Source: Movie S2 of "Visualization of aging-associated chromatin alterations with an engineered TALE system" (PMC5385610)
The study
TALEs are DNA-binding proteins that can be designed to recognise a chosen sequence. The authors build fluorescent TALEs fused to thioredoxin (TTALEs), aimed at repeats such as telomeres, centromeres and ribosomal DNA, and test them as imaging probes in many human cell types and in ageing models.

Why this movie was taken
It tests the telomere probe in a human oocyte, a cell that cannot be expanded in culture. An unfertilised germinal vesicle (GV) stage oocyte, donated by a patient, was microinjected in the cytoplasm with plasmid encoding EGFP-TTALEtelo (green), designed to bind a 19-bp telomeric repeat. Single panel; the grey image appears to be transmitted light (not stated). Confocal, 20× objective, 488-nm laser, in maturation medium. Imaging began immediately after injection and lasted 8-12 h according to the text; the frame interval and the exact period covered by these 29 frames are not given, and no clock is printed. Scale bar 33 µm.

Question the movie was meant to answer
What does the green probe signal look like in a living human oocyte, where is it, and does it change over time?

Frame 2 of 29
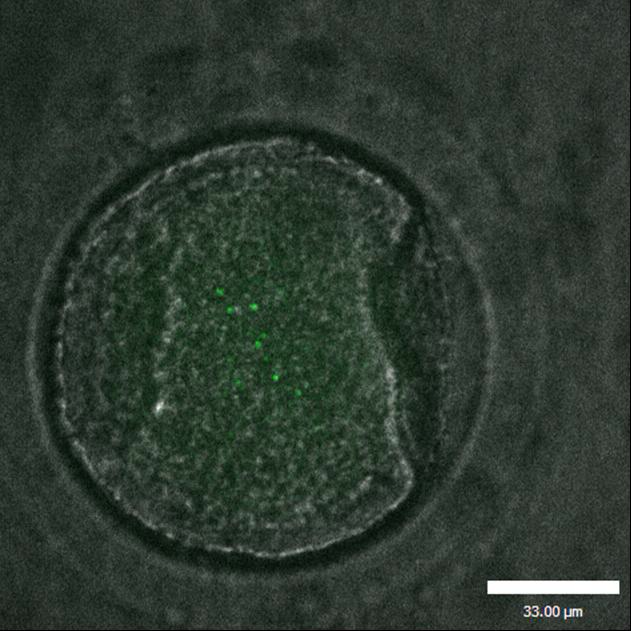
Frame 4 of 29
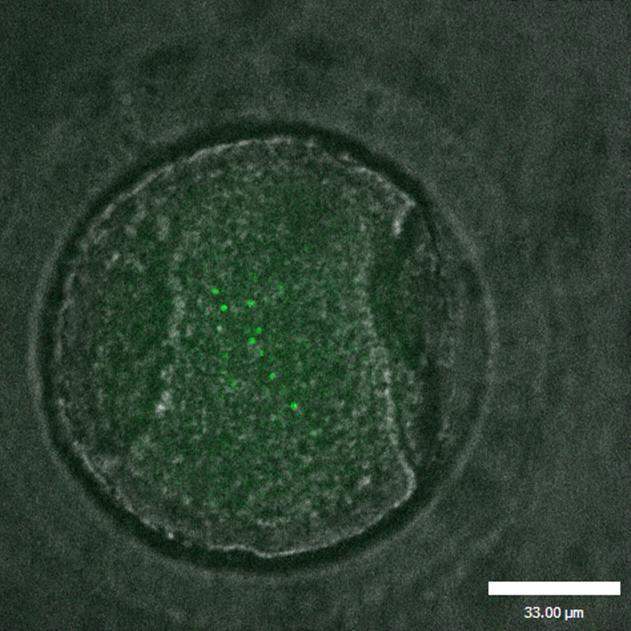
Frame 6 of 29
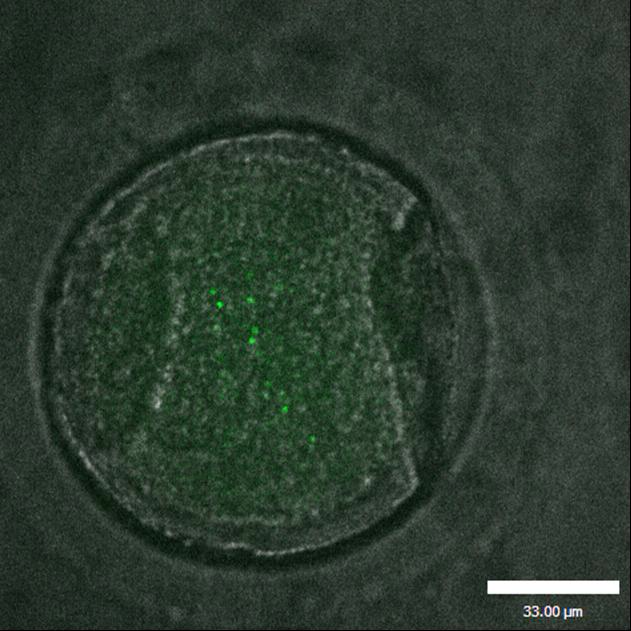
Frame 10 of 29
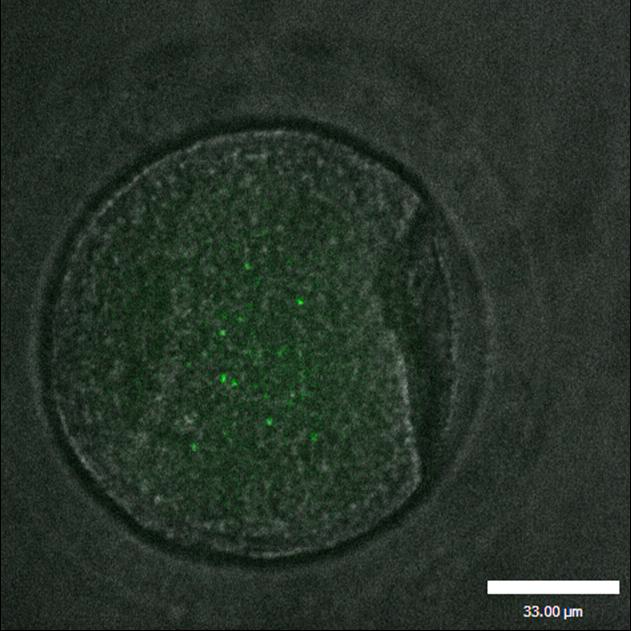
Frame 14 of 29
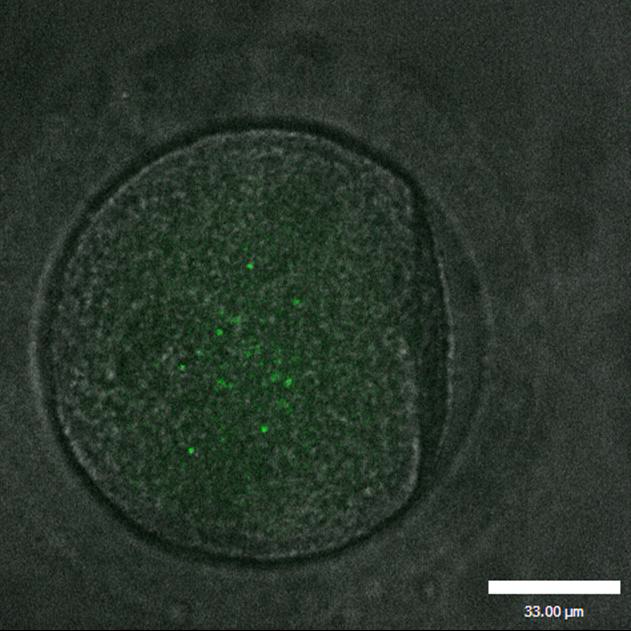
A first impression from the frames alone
Most of the telomere-probe-channel foci lie outside the probable nucleus. The frames show scattered foci over about 45-55 µm, with the best GV candidate beside them and only a few foci overlapping it. A telomere probe should mark chromosome ends inside one GV of about 30 µm. Inference: most foci are more likely probe aggregates, lysosomes or autofluorescent lipofuscin than telomeres. This bears directly on the movie's purpose. The GV identification is itself uncertain because no nuclear envelope is resolved.

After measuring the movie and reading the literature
Oocyte "telomere" dots spread wider than one nucleus
In one human egg cell injected with a glowing telomere probe, the bright dots come to span up to about 57 µm, too wide for a 30 µm nucleus, so at least some, and probably most, are not telomeres.

What is missing comes first: this single oocyte has no DNA stain, FISH, z-stack or uninjected control, so the identity of the dots is untested.

A human oocyte keeps its chromosomes in one nucleus, the germinal vesicle (GV), 29.8-31.6 µm wide (PMC10416848). A telomere probe should therefore make dots confined to one such sphere. I asked whether the dots in Movie S2 obey that limit.

The dots are real: 7-16 strong ones per frame, none comparable outside the cell, tracks of up to 26 frames. The oocyte measures 96 x 111 µm, which supports the scale bar. Frame 1 resembles frame 29, not frame 2 (0.45 versus 0.00), so it is the end of the movie placed first.

The dots span over 36 µm in 24 of 29 frames, and 54-57 µm in frames 25-29. From frame 6 the best-placed 30 µm circle still leaves 30% outside on average. So at least some dots are outside a single GV. Several results limit this. Frames 2-5 span only 26-35 µm, and with the brightest dots alone only 14 of 29 frames exceed 36 µm. A well-placed circle of 30-40 µm still holds 70-85% of late dots, so span alone cannot prove that most lie outside.

'Most' depends on a smooth rounded area with a nucleolus-like body, to the left of the dots in frames 18, 20, 26 and 28. Across these four, 38 of 49 dot counts fall outside it, and its diffuse green is slightly low. I outlined it by eye; it might be a vacuole. In Movie S3, 60-63 of 63-64 foci lie in the stained nucleus, so the probe family can look nuclear.

What the dots are is inferred. They are present in the first true frame, and the text says imaging began immediately after plasmid injection. This favours something already there, such as the autofluorescent lysosomal bodies reported in human oocytes (PMC12361380; about 43%). Dot number does rise modestly, from 8-12 to 14-16, which leaves probe aggregates at about 33%. Mostly telomeres: about 12%.

The paper calls the signals telomeric, outlines only the cell in Figs S4E-F and S6F, and shows FISH proof in other cells. By eye, the S4E scale bar makes the oocyte too small and so understates the spread. The result is a caution about one demonstration, not about the probe elsewhere.

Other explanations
1. Cytoplasmic aggregates of the probe, about 33%. For: unmodified TALEs aggregate in this paper, including an rDNA TALE in cytosol; modest rise in focus number. Against: thioredoxin fusion was chosen to prevent this; foci already present at the start; no net haze rise.
2. Mostly telomeres in the GV, about 12%. For: frames 2-5 fit nearly in one 32 µm circle, and 70-85% of later foci fit in one 30-40 µm circle; the probe matches FISH in other cells. Against: late span, foci beside the candidate, no green enrichment in it.
3. True nuclear foci and cytoplasmic foci in near-equal mix, about 6%. The few foci over the candidate may lie above or below it.
4. Injected debris or other labelled organelles, about 6%. No test.
5. Candidate GV is a vacuole, about 20% (cuts across the others): removes the overlap count, not the span test.
6. Noise or compression: rejected.

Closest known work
Nearest: PMC12361380 (opened, passages): human oocytes contain autofluorescent lysosomal refractile bodies with aggregated protein; lysosomes cluster around the GV. Same: central foci in living human oocytes. Differs: no TALE. What is left as new is only that the foci in this published telomere movie break the size limit of one GV.
PMC5385610 (source, opened): cytosolic aggregates of unmodified TALE in cultured cells; reads oocyte foci as telomeres.
PMC10416848 (opened): human GV diameter 29.8-31.6 µm.
PMC11913445 (opened): endolysosomal assemblies in mouse oocytes.
PMC10380668 (opened): chromatin in human and mouse GV, no telomere probe in passages read.
PMC5225478 (opened): TALE imaging, no oocytes in passages read.
PMC5100022 (not opened): TALE imaging in Arabidopsis.

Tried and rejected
Low-threshold detection (7 MAD) gave 31-75 spots but 28-101 negative peaks, so it was not used. Texture maps did not isolate the GV. Averaged transmitted light blurs the GV. The claim that all frames 2-29 span 45-55 µm fails for frames 2-5 and 16. My first view that foci do not build up was too strong: their number rises modestly. Searches found no published challenge and no other TALE oocyte case.

